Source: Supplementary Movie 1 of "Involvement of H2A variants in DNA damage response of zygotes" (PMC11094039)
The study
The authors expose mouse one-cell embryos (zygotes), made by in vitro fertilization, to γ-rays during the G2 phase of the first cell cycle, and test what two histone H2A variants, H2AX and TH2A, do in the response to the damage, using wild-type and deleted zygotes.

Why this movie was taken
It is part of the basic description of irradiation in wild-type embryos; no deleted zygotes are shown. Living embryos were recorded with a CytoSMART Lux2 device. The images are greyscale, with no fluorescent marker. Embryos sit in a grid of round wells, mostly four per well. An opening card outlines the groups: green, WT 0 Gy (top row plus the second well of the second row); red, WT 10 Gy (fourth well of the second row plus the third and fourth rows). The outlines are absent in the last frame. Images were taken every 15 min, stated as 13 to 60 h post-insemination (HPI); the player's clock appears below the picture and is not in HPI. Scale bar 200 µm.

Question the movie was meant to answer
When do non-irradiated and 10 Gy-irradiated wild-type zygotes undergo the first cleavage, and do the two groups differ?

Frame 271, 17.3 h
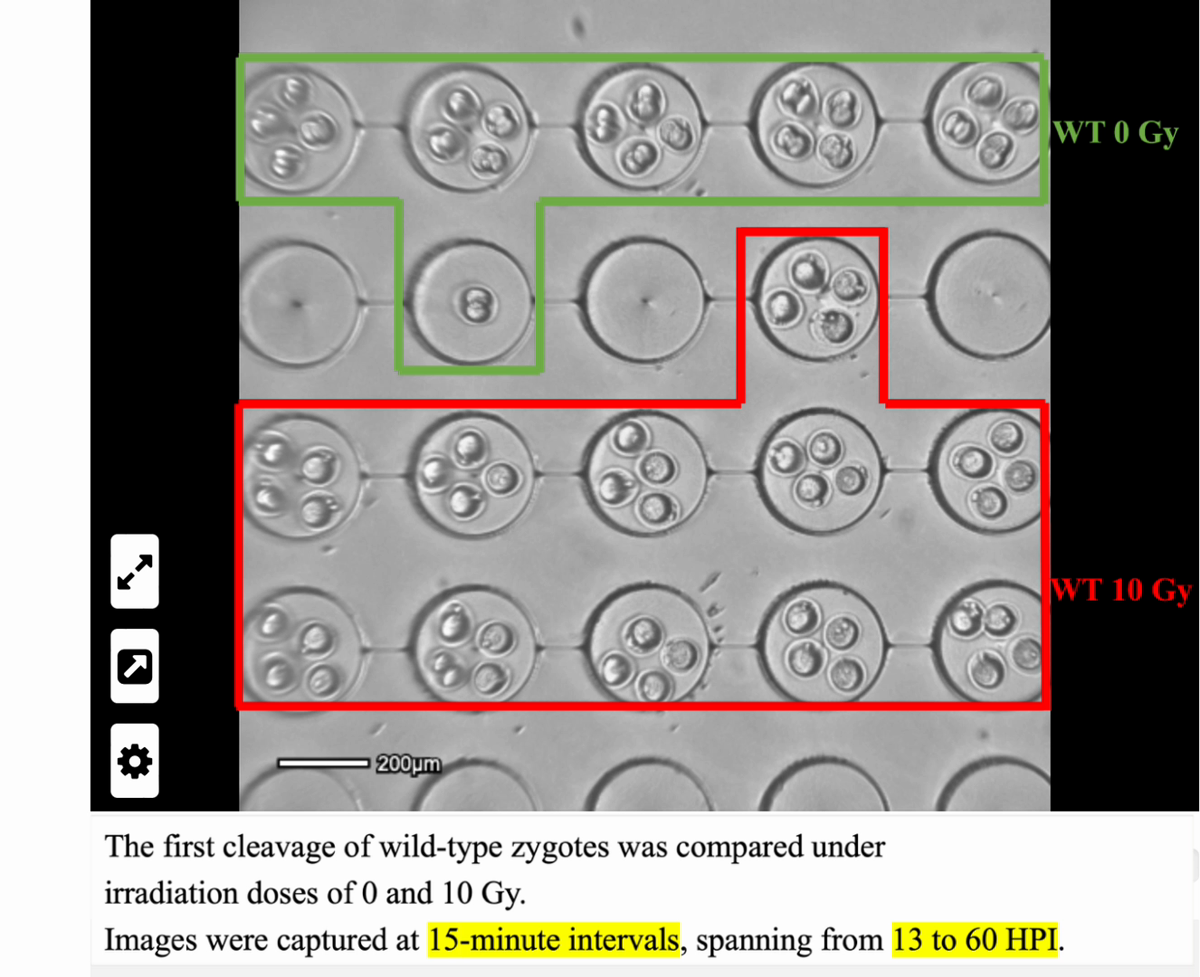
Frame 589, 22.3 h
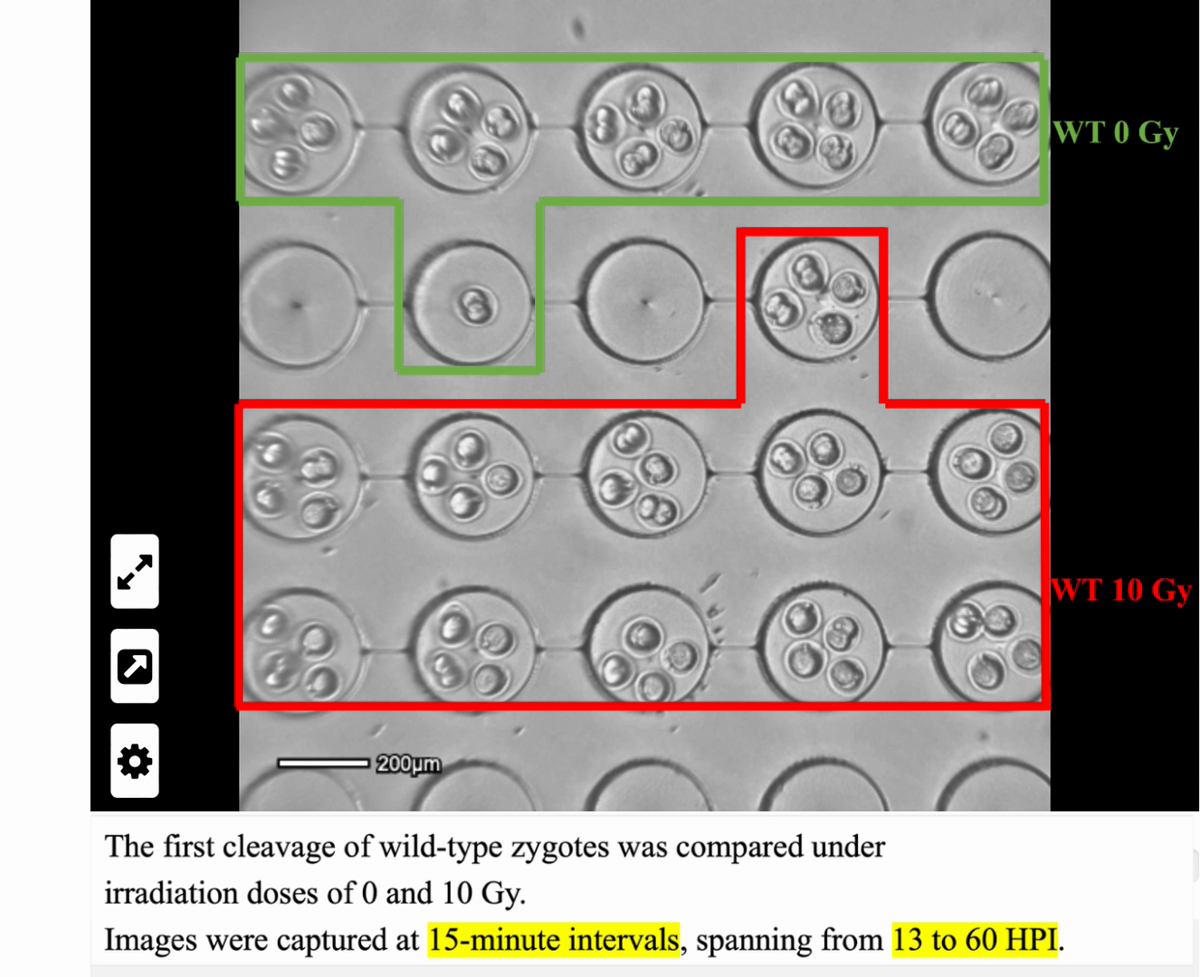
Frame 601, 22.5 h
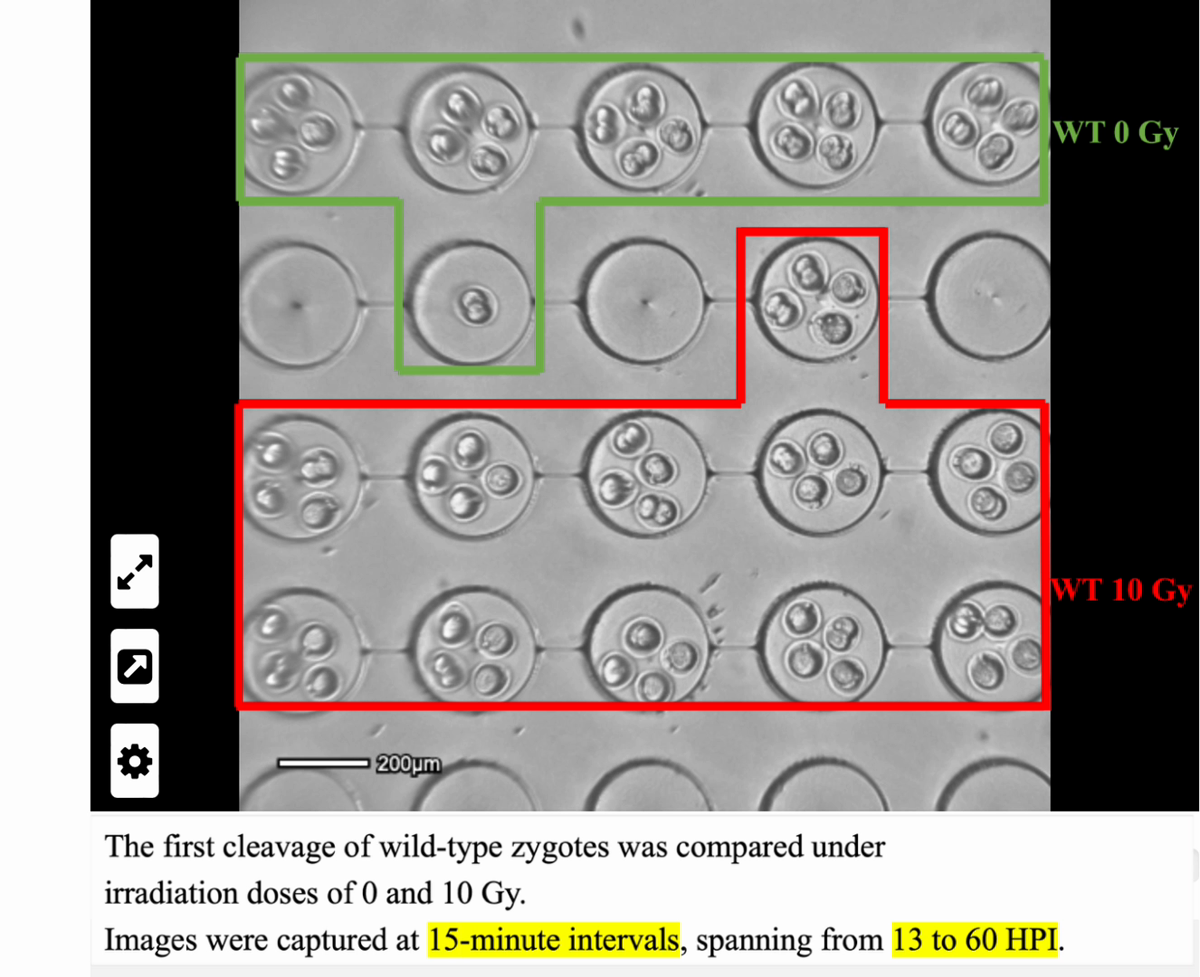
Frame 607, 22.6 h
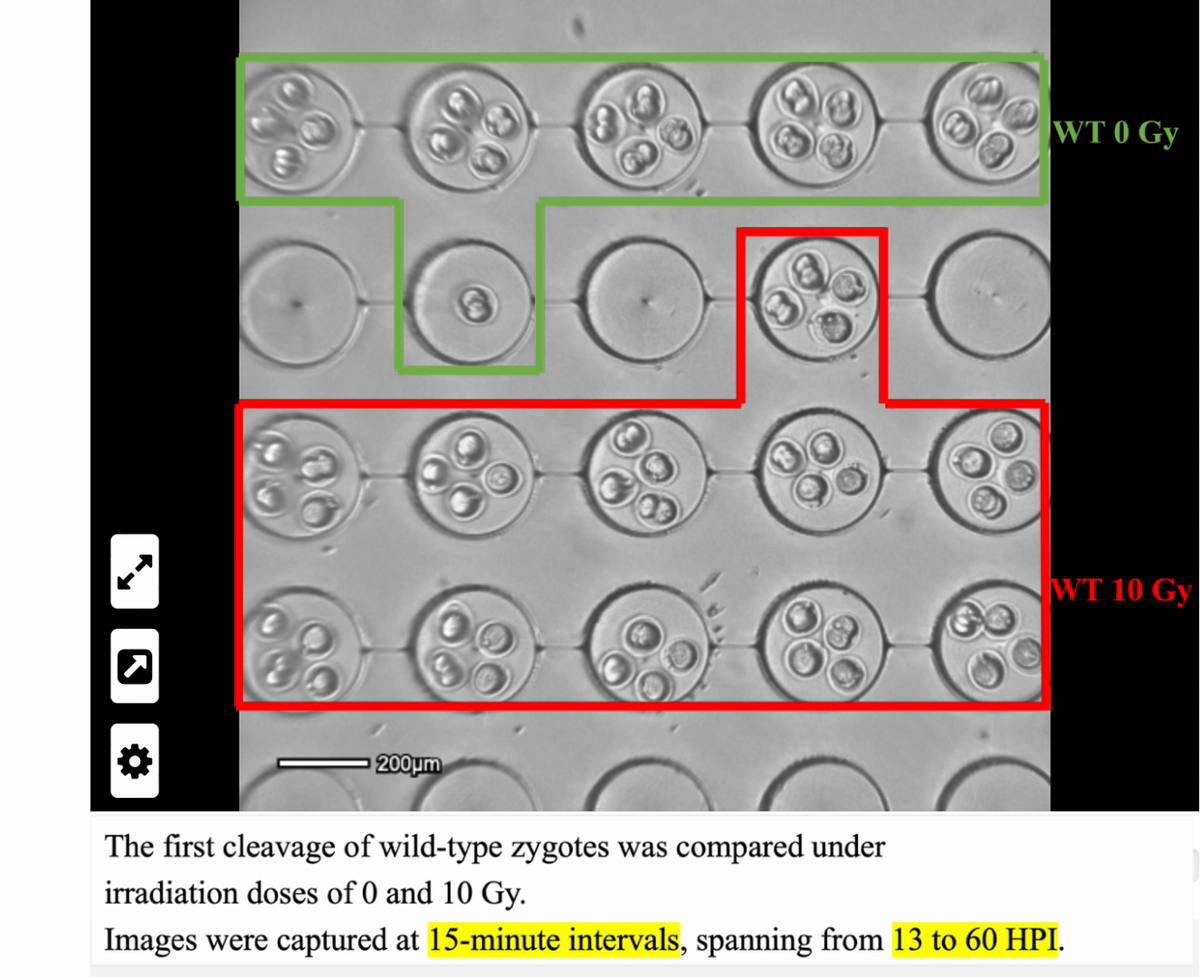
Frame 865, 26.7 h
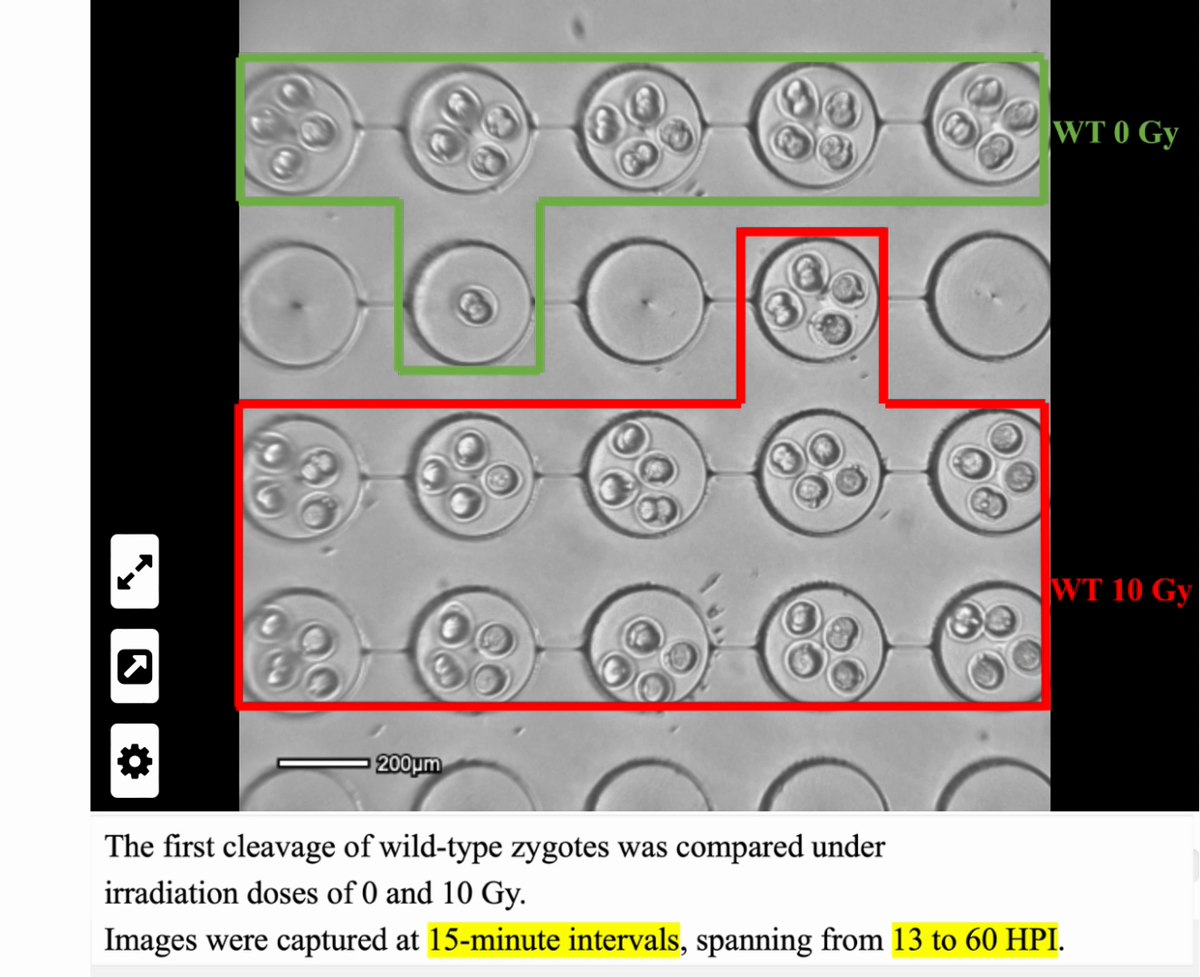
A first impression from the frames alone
First cleavage after 10 Gy comes in two batches separated by a silent gap of about nine hours. Seen: by my counts about 19 of 44 irradiated zygotes first cleave at about 17-22 h, none between about 22 and 31 h, and about 17 between 31 and 39 h. The second batch starts as controls enter second mitosis. Known: a checkpoint that decays independently in each cell would be expected to give one broad distribution. Inference: zygotes that miss the first window may wait for a cytoplasmic timer, such as cyclin accumulation or a CDK1 oscillator, to come round again. Alternatives are two classes of damage repaired at fast and slow rates, or two cell-cycle positions at irradiation. The background asks only whether the groups differ, so the two-batch structure is an unexplained extra.

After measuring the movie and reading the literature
Irradiated mouse zygotes first divide in two waves
After a strong dose of gamma-rays, 19 of 44 one-cell mouse embryos made their first division a few hours late, none divided for the next nine to ten hours, and 17 more then divided in a second wave; the paper's own Figs 1A and 3B already plot this two-step curve, and why it happens is untested.

A mouse zygote irradiated in G2 must decide when to enter its first mitosis. The first reader noticed two groups separated by a silent gap. The pattern is real; its cause is untested, because nothing in these movies reports DNA content, nuclei or CDK1, and only one high dose and one irradiation time were used.

I scored 65 embryos at 15-min steps by eye, unblinded, beside a change trace. Controls cleave at a median 14.1 h and again at 32.6 h. Of 44 irradiated embryos, 19 first furrow at 16.8-21.7 h, none in the next 9.6 h, 17 at 31.3-38.7 h, six later, and two were not seen to divide. The trace detects every control cleavage and none in irradiated embryos at 22.8-26.2 or 27.2-30.4 h. Two of its entries duplicated a neighbour, so it covers 42 embryos; the other two were re-measured and are silent there. Two components fit better than one, and a single log-normal gives such a gap in 0.2% of simulations.

Both other 10 Gy movies show it with automated times, although wild-type and TH2A-deleted second batches can start at 29.4-29.6 h and TH2A-deleted has only one early embryo of 15. In Movie 5, 15 of 20 H2AX-deleted embryos divide early against 10 of 20 wild type, and the rest follow from 37.1 h.

It is already plotted. Fig. 1A (129 embryos) rises to about 38% at 23 h, is flat to about 30 h and rises again; Fig. 3B repeats it in three genotypes. The passages I read do not discuss the plateau.

A G2 checkpoint whose late escapers wait for second-cycle mitotic activity fits best, at about 50%. Evidence is mixed: 9 of 17 second-batch cleavages lie within the control second-mitosis range, 8 after it, and the batch is about 2 h later (P = 0.002). Sixteen first-batch embryos divide again 18.8 h after their own first cleavage (slope 0.94 +/- 0.22), so their clock is not fixed to fertilization. Jacquet et al. 2002, known to me only by title, reports that arrested zygotes may re-enter S-phase without cytokinesis. Fast and slow repair remains a serious rival.

Two of 44 embryos furrow near 18 h, regress and divide at 36-37 h, so failed cytokinesis occurs. The 17 second-batch embryos show no shape change earlier, but my test for silent mitosis failed its positive control.

Verdict: observation confirmed, already plotted in the source; mechanism open.

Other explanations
1. Fast and slow repair, or two damage levels: about 25%. For: arrest lengthens with dose (Fig. 1C), and the second batch lags control second mitosis. Against: does not by itself place the second batch near second mitosis. Needs other high doses; not run.
2. Silent or failed first mitosis, then division at the next: about 15%. For: 2/44 embryos furrow, regress and divide at 36-37 h. Against: 0/17 second-batch embryos change shape at 14-23 h. My nuclear test failed, so this is not excluded.
3. Two cell-cycle positions at irradiation (11 HPI): about 7%. Control first cleavages span only 1.5 h, against 16.3 h between batch medians; a sharp commitment point could still sort them. Needs varied irradiation time; not run.
4. Artefact (hidden end-on embryos, focus jumps, splice): about 3%. Eye and trace agree, as do two more movies and the authors' pooled curves.

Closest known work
Nearest opened: PMC11094039 (source; Figs 1 and 3, passages): the same two-step curve is plotted. New here is only per-embryo scoring and the comparison with control second mitosis and the 18.8 h carried-over interval.
PMC8998204 (opened, passages): neocarzinostatin before S phase slows first cleavage in a dose-dependent way; fixed time points, no continuous curve. Its reference list gives Jacquet et al. 2002, 'Mouse one-cell embryo undergoing a radiation-induced G2 arrest may re-enter S-phase in absence of cytokinesis': not read, title only, the closest lead on mechanism.
PMC3576397 (opened, passages): zygotes from sperm with fragmented DNA delay or arrest at G2/M; scored at fixed times.
PMC3769350 (opened, passages): H2O2-treated sperm, end of M phase 22.5 vs 20 hpi; no second wave.
PMC7505953 (search abstract only, not opened): H2O2-treated zygotes arrest in G2 with p53/p21.

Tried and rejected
Texture test for nuclear-envelope breakdown: rejected, as it missed the known event before cleavage (0.98). Two r3c1 positions were wrong in checks and were re-measured; the a check trace counts still contain the duplicates. Largest-gap statistic over all times picked the sparse tail (47.5 to 57.2 h), so a central-gap simulation was used. Strict fertilization-fixed timer: disfavoured. Searches for a published two-wave recovery in irradiated zygotes found none, but older radiation embryology is poorly covered in that collection.

